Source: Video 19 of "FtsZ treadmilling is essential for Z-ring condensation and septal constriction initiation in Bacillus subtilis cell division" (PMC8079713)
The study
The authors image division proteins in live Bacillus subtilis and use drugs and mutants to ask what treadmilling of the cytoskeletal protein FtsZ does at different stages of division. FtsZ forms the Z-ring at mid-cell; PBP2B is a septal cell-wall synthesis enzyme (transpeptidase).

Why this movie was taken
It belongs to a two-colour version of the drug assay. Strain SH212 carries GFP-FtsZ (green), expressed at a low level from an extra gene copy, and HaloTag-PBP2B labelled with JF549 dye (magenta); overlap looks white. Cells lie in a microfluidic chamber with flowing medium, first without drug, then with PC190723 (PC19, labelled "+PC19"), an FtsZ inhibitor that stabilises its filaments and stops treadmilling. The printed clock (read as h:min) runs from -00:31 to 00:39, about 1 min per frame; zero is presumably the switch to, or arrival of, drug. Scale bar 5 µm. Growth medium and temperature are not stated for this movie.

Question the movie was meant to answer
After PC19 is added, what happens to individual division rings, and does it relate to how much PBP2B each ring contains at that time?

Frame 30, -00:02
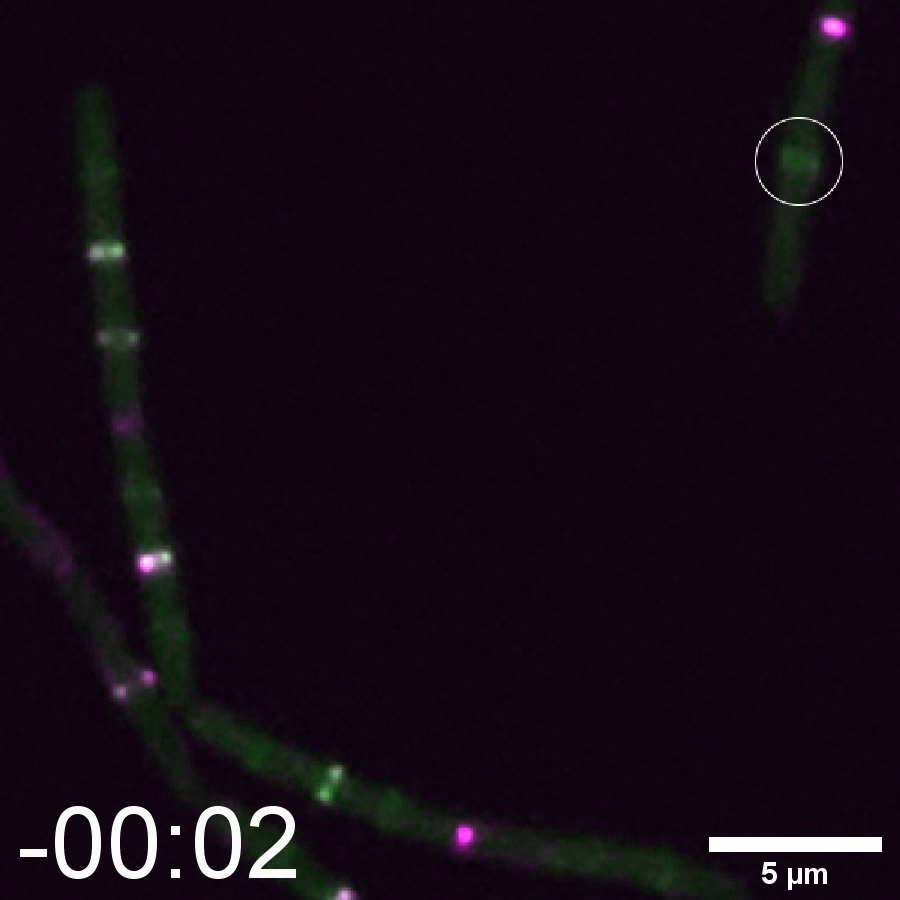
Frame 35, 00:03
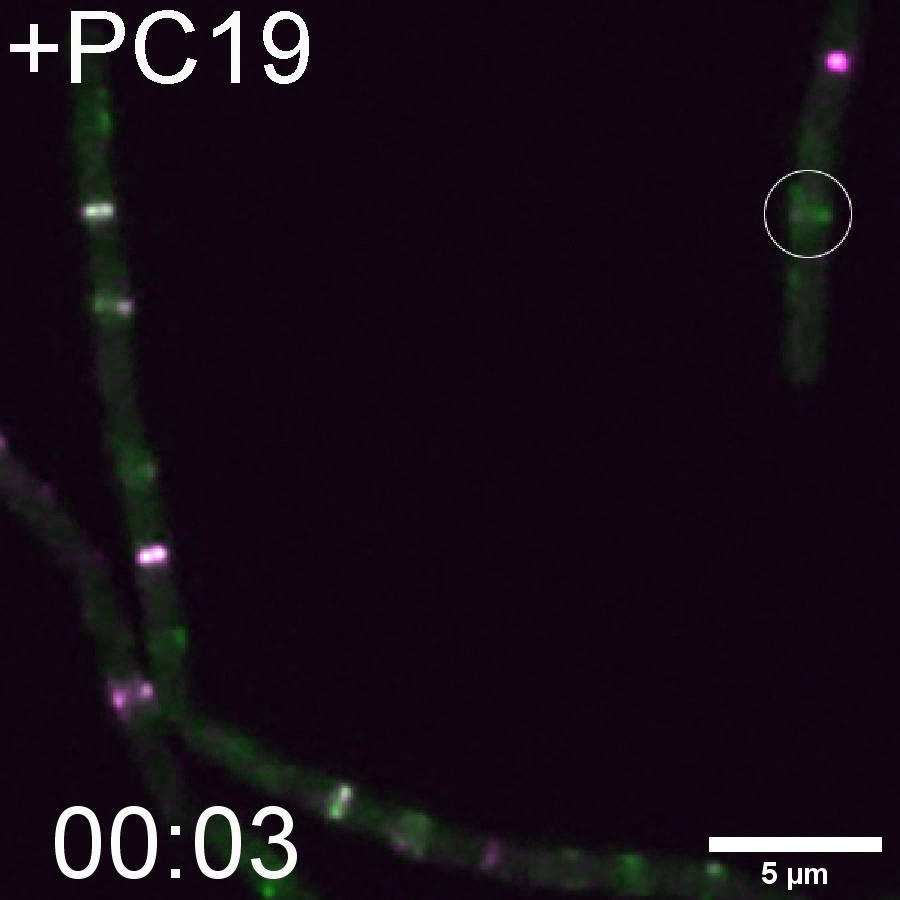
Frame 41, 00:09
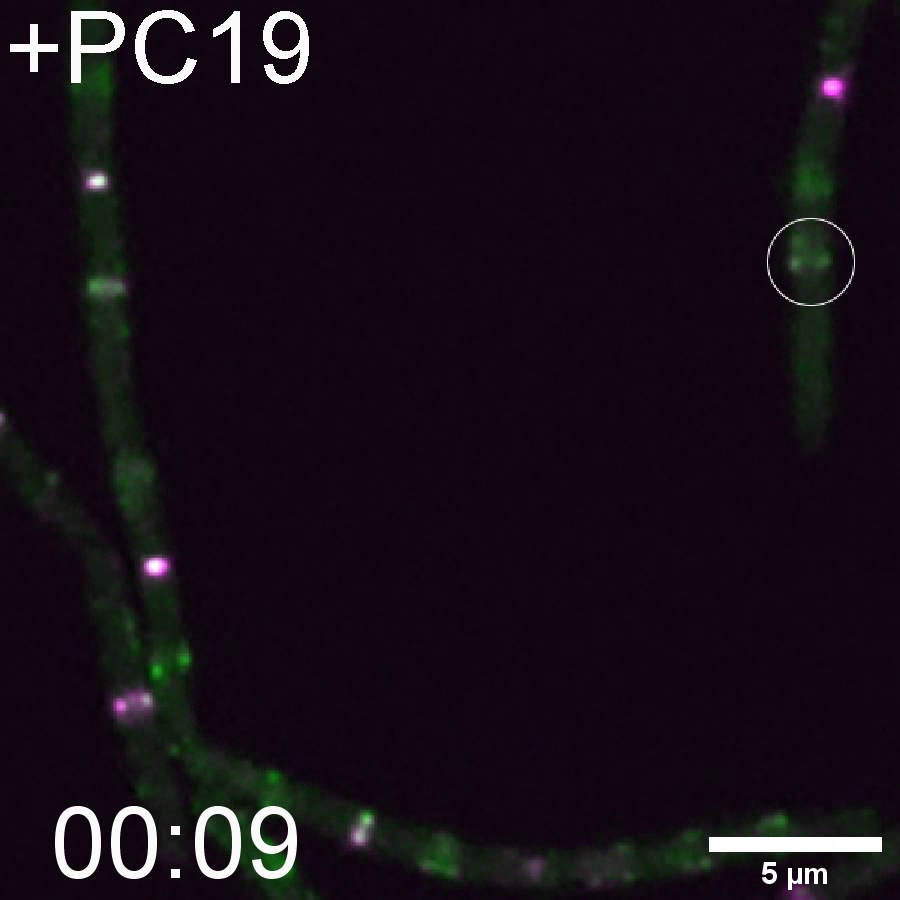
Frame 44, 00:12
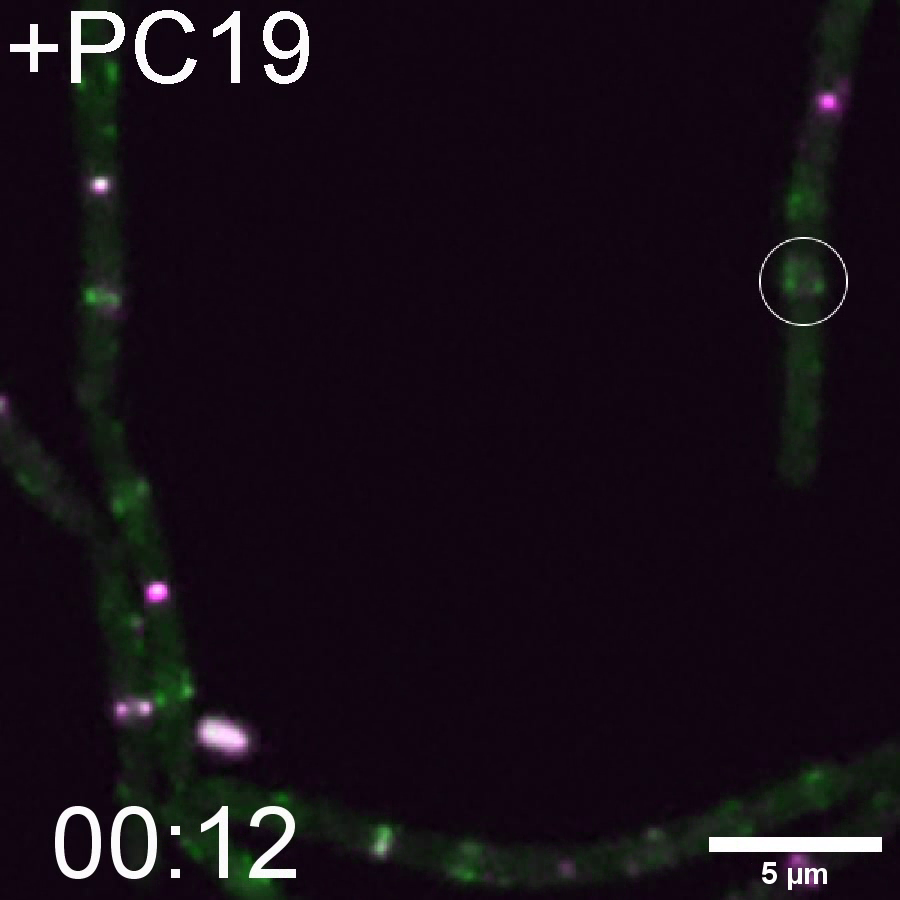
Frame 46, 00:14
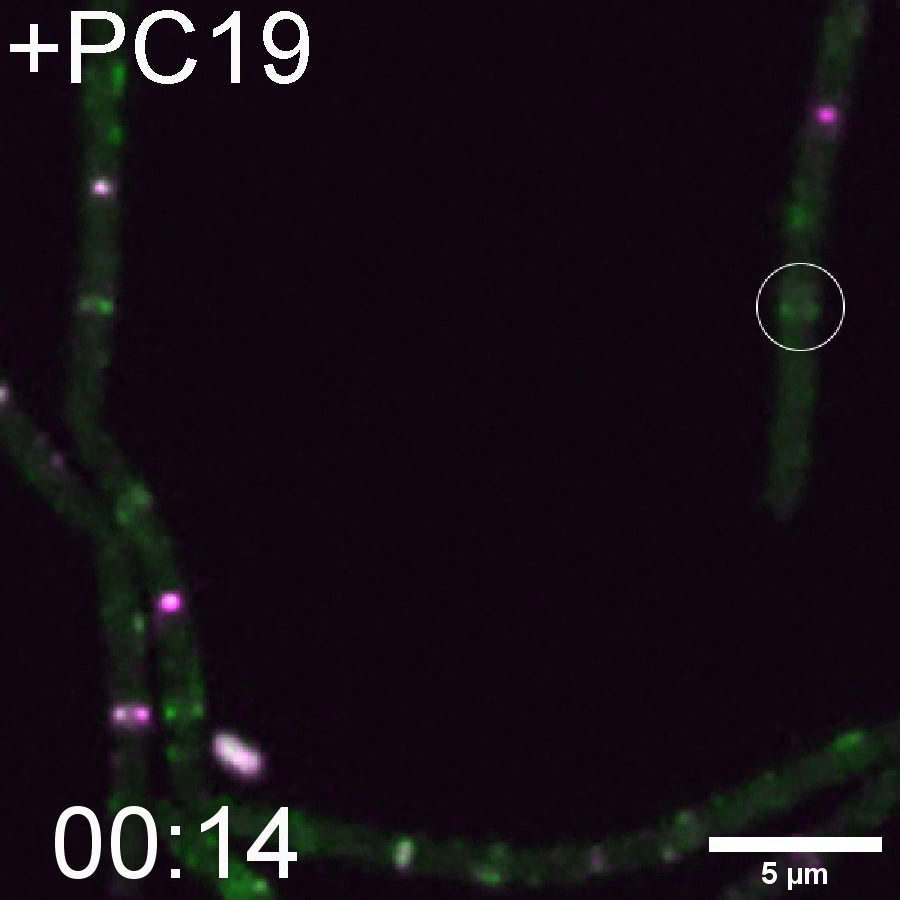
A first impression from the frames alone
A ring with only a trace of PBP2B at drug arrival survives PC19 and closes very slowly. Seen: this ring has a trace of PBP2B at -00:02 and gains some by 00:03. Its PBP2B weakens around 00:12-00:20, returns by 00:23-00:24, and the band shortens to a compact focus by 00:33. The circled site, with less PBP2B and a less condensed band, disperses by about 00:21. Inference: the point at which treadmilling becomes dispensable may lie at very low synthase content, or may depend on FtsZ having condensed first. PBP2B amount may then set speed rather than outcome. A two-class view (pre- or post-PBP2B) does not easily describe this ring.

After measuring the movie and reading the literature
A young ring survives the drug, closing slowly
One young bacterial division ring that had already begun loading a wall-building enzyme when the FtsZ drug arrived kept narrowing slowly, which fits the mixed outcomes and slow closures the authors already plot for such rings.

Some tests could not be run: there is no membrane dye, end-on view, calibrated PBP2B or second field of this strain. What follows concerns one ring, compared with four other survivors and one dispersing ring in the same field.

The first reader said that a young ring holding a trace of PBP2B when PC19 arrives survives and closes very slowly, while the circled ring disperses. The slow narrowing is real. The FtsZ band starts near 1.1 µm, begins narrowing at +2 to +4 min and shrinks at about 19 nm per minute to 0.42-0.50 µm. PBP2B narrows in step and the cell keeps its width. With the paper's curve its full constriction time is 42 min; the other treated rings give 21, 21, 26 and 39, and two untreated rings 13 and 16. Completion is not shown. The circled band fades by frames 50-53.

'Trace' is wrong. At arrival its PBP2B is about fifteen standard deviations above null sites on the same cell, 3.5 times the circled ring, and had doubled in the preceding minutes. The dye was pulsed and washed out, and magenta per cell area falls to 40% before the drug, so late rings probably look poorer than they are. The later dip is measurable, but the cell is moving and dimming then.

The inferences are not supported. This ring exceeds the circled one in both condensation and PBP2B. Ring L had weak, poorly condensed FtsZ, by a noisy fit, yet narrowed; the other four survivors were thinner than the circled ring, so condensation is not excluded. Rings B and L had equal PBP2B at arrival and closed at rates differing twofold. Against my rejection, PBP2B averaged during narrowing follows rate loosely in these five, and in Video 21 weakly (rho 0.42, p 0.03, n 28, with duplicates), though not for initial PBP2B (rho 0.17).

The paper already plots the range: about a fifth of 205 low-PBP2B rings constrict, outcomes are mixed by thickness and FtsZ, apparently nascent rings of this strain may be misclassified condensed ones, and constriction times after PC19 reach 50 min. Silber and colleagues report mixed intermediate rings under FtsZ depletion.

Against my reading, 42 min is far above the published median near 23, the 457 nm axial width sits nominally on the nascent side of the cut, and narrowing was not demonstrable before drug arrival. I still think this is an ordinary ring caught at the transition, at the slow end of the published range; the cause of its slowness is untested.

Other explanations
1. LABEL DILUTION MAKES THE RING LOOK PBP2B-POOR. A 15 min JF549 pulse then a wash, with no dye in the flow mentioned, so newly made PBP2B should be dark (inference; no pulse-chase control). Mean magenta per cell pixel falls 31 to 12.7 by frame 31 and 4.5-7 at the end while visible cell area triples; total magenta fluctuates, 779 to 286-565, so bleaching and cells crossing the edge also contribute. Against as the whole story: R and U are brighter at the same time. As a contributor: 65%.

2. FtsZ CONDENSATION, NOT PBP2B, DECIDES. Y exceeds the circled ring in both condensation (457 v 615 nm) and PBP2B (14 v 4), so 1 pair cannot separate them. 1 of 5 survivors speaks against: L had weak FtsZ (6.5), axial fit about 630 nm and PBP2B 20, yet narrows; its fit is noisy and a neighbour overlaps. For the rival: the other 4 survivors (386-457 nm) are all thinner than the circled ring, and the paper finds thickness informative. FtsZ amount is only weakly predictive. 15%.

3. PBP2B AMOUNT SETS SPEED. Rate in nm/min against PBP2B at arrival, 5 treated rings: Y 19/14, B 17/20, L 38/20, U 41/31, R 41/59. B and L start alike and differ twofold. Against my rejection: PBP2B averaged while narrowing (Y 12, B 24, U 34, L 46, R 56) tracks rate loosely. Video 21: initial PBP2B rho 0.17, p 0.40, n 28; mean PBP2B rho 0.42, p 0.03; constricting only (n 21) 0.26, p 0.25 and 0.35, p 0.12. Duplicate tracks make these p values too small. 25% as a partial factor.

4. NOT REAL CONSTRICTION (tilt, focus, collapsing protein band). Both channels narrow together for 30 min with stable cell width. 7%.

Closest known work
PMC8079713 (source, opened) is nearest: same strain and drug; outcome against PBP2B, FtsZ and thickness (univariate), and slow closure after PC19. Left as new: only this single ring's joint two-colour trace, including a transient PBP2B dip.

PMC7921118 (opened at passages): ADEP depletion of FtsZ in B. subtilis; early rings disintegrate, late finish, intermediate are mixed (29% finish, N 178), with completion after substantial PBP2b arrival. Same graded transition, different perturbation.

PMC10994842 (opened at passages): PC190723 slows processive PBP2B 13.4 to 8.1 nm/s without stopping it; synthase speed correlates with constriction rate. Consistent with slow closure; does not, in the passages read, test PBP2B amount per ring.

PMC10994846 (S. aureus; search abstract only, not opened): constriction independent of treadmilling.

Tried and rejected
Video 20 as a replicate: same field. Half-maximum width alone: fails when one edge spot dominates (frames 32, 48), so outliers were filtered and both colours compared. Null sites beside the circled ring: one offset (+45 px) is clearly not null (PBP2B 7.7, FtsZ 6.4) and the others reach 11.5, so the null rests on the Y cell; the circled ring's PBP2B of 4.0 is therefore less certain. Video 21 tracking: 101 detections, mostly short, some duplicates, so weak evidence only. Linear extrapolation of closing time (55-60 min) replaced by the paper's curved model (42 min), which returns 13 and 16 min for two untreated rings, close to the paper's untreated median.

